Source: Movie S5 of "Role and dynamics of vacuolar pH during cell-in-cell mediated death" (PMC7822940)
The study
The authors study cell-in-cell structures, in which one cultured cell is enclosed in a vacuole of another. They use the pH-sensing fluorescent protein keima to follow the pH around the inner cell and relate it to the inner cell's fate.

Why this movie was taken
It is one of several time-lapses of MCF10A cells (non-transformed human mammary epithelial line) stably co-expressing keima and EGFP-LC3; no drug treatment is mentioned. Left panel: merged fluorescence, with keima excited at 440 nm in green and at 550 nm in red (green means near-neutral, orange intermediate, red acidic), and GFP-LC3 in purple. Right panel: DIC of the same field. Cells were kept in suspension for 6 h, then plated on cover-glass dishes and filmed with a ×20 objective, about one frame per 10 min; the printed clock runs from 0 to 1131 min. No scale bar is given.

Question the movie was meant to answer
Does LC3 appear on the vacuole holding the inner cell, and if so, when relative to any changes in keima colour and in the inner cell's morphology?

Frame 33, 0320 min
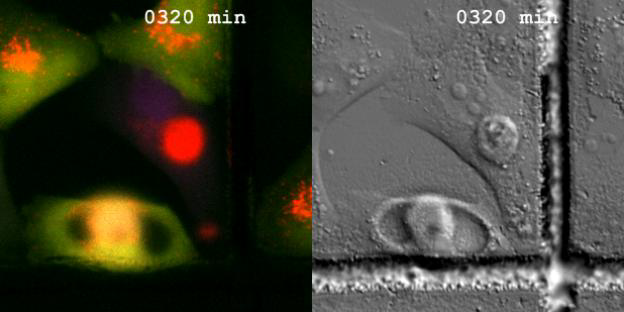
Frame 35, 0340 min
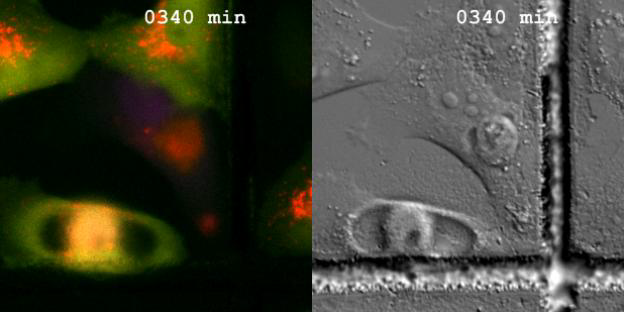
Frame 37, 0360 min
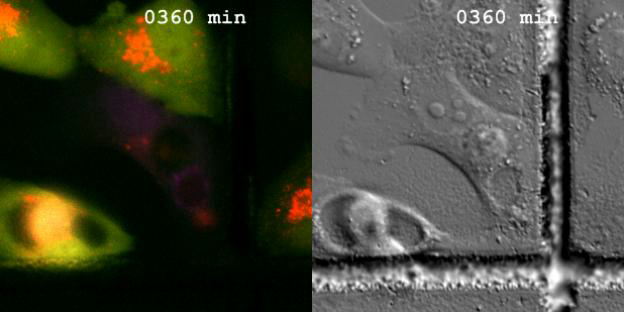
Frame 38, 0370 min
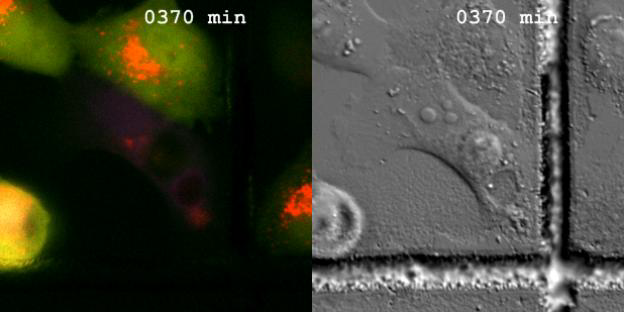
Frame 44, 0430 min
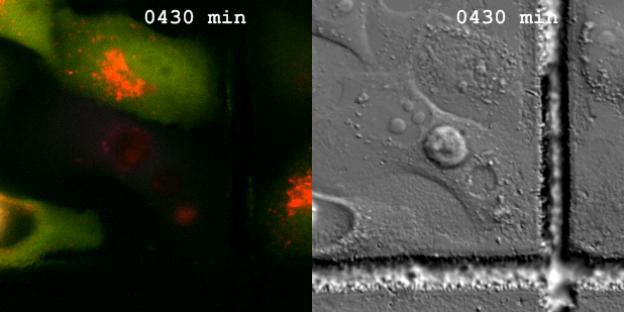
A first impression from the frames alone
LC3 marks a newly formed small vacuole about 30 min before it rings the corpse vacuole. Seen: an irregular outline appears in DIC at 350 min, right after corpse neutralisation. It is an LC3-rimmed vacuole by 360 min and loses the rim by about 380 min. The corpse ring becomes clear only at 390 min. Inference: a common disturbance may act on two membranes with a delay, or the small vacuole may be membrane shed from the corpse vacuole that is repaired first because it is smaller. A coincident macropinosome remains possible.

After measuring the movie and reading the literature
Two vacuoles gain LC3 rims in sequence
In one host cell (1 event), just after the acid vacuole around a dead engulfed cell suddenly lost its acid signal, a new vacuole appeared beside it and carried an LC3 rim for about 20 minutes, and roughly half an hour later the dead cell's own vacuole gained a stronger LC3 rim; the cause is untested.

What cannot be tested comes first: this is one event in one cell, with no fluid marker, no membrane-specific label, no damage marker and 10-minute frames. The order of events can be measured; its cause cannot.

The order holds. The host contains a dead cell in a strongly acid vacuole. At frame 35 (340 min) a fluid crescent opens beside the corpse and its colour shifts toward neutral; by frame 36 most of the signal has gone. In that same frame DIC shows a large irregular outline in the host tail, absent 10 minutes earlier, which rounds into a clear vacuole.

This vacuole carries an LC3 rim at 360 and 370 min (contrast 8.2 and 6.0, against a random-position maximum of 3.59). It is borderline at 350 and within noise from 380. The corpse vacuole has no rim until 380 (3.7), then a strong one (12.9, 19.9, 18.5) that fades by about 440. A blind scan finds both and no other small rimmed vacuole in this host. The offset is 20-40 minutes.

Both vacuoles become acid after their LC3 episode: the corpse's red/green ratio climbs from 0.5 to 4.9 and stays above 3 when the ring has gone; the small vacuole reddens and shrinks. That is the order the paper describes for corpse vacuoles, and entosis belongs to a known class of single-membrane LC3 conjugation. A macropinosome-like vacuole plus the corpse vacuole, each on its own clock, is the simplest account. A neighbouring cell pair retracts from the tail at that time.

Evidence on origin is mixed. The small vacuole is a dark hole at 440 nm (7-11 against 16-18 in cytosol), as expected for outside fluid. But the neutralised corpse is itself no brighter than cytosol, so a shared, washed-out lumen is not excluded. The frame 35 keima area seems to point toward the new vacuole, yet shape measures do not support it. The lost keima does not raise cytosolic green. Opening to the outside and resealing as two compartments therefore stays possible, about 20%. 'Repaired first because smaller' has no supporting measurement.

It does not repeat in five other movies, but none viewed shows an abrupt corpse neutralisation, and not every frame was viewed. In S3 a small vacuole beside the ringed entotic vacuole has no ring. The paper reports post-death LC3 on the corpse vacuole for this movie; the text and Figs 3, 4 and S4 mention neither the companion vacuole nor the neutralisation.

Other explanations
1. SHARED TRIGGER: the corpse vacuole opens, probably to the outside, and the membrane reseals as two compartments that recruit LC3 in turn. About 20%. For: at frame 35 DIC shows a fluid crescent and, by eye, the keima area points toward the tail, where the frame 36 outline starts. Integrated corpse red falls 361k to 38k from frame 34 to 36, with no rise in host cytosol green (18-21 to frame 36, 16-19 after). Against: the wedge is by eye only; shape measures do not support it (solidity 0.91 to 0.92, circularity 0.60 to 0.66, lowest point y 166 to 167 between frames 34 and 35). No continuity is resolved at 10 min.
2. SHED FROM THE CORPSE VACUOLE and repaired sooner because smaller (the reader's second idea). About 12%. For: adjacency. Against: the green hole; the outline at frame 36 is large and not a small bud. But the test is weak: after neutralisation the corpse's own green (14-19) equals host cytosol (16-18) in widefield, so the corpse may have kept little keima, and a shared, washed-out lumen is not excluded. At frames 37-38 the small vacuole interior is also redder (15-21) than the corpse interior (7-12), which may be LC3 bleed and glare from the red tail body, or trace acid keima.
3. ARTEFACT (bleed, focus, scaling, overlap). About 2%. Against: seen in DIC and blue, no green ring, above the null, tracked over frames.
4. Cytosolic GFP-LC3 squeezed round a hole. About 5%. Against: the hole persists after frame 39 with no ring.

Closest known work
NEAREST OPENED: PMC7822940 (source): same corpse-vacuole LC3 after death followed by acidification. Left as new: only the companion LC3 vacuole and the neutralisation before the rings, in 1 event.
PMC11361636 (review, passages opened): places entosis in the LAP-like, V-ATPase-ATG16L1 class of single-membrane LC3 conjugation.
Not opened, leads only: PMC3223412 (Florey 2011, not in the open collection; recalled: LC3 on single membranes of entotic vacuoles and other macroendocytic vacuoles, hence 'known kind'). PMC4502810 (Florey 2015, not available; title: V-ATPase and osmotic imbalances activate endolysosomal LC3 lipidation). PMC9604538 (abstract opening): raised vacuolar pH assembles V-ATPase and recruits ATG16L1, same order as corpse neutralisation then LC3, but pathogen vacuoles. PMC11939036 (abstract opening): Ca2+ leak from a phagosome triggers LC3 on multiple membranes; closest to one disturbance marking two vacuoles, other cell and cargo. PMC9203271 (abstract opening): macropinosome shrinkage.

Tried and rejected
Artefact check: ring contrast in red and green, null positions, blind scan. Green gives no ring; red follows blue because purple is drawn with red.
Leak of corpse keima into host cytosol: no rise in green in cytosol or nucleus, though dilution below detection is possible. Host cytosol red falls from 32 to 22 at frame 36, probably less glare from the saturated corpse.
Wedge-shaped corpse at frame 35: by eye only, not supported by solidity, circularity or lowest point.
Small vacuole filled with keima as bright as cytosol: rejected at frames 37-39, but not decisive against a washed-out shared lumen, since corpse green equals cytosol.
Automated search for other abrupt keima losses: finds frame 35-36 here but is swamped by moving bright cells, so it is not a valid negative; repeats were judged by eye from sampled frames.

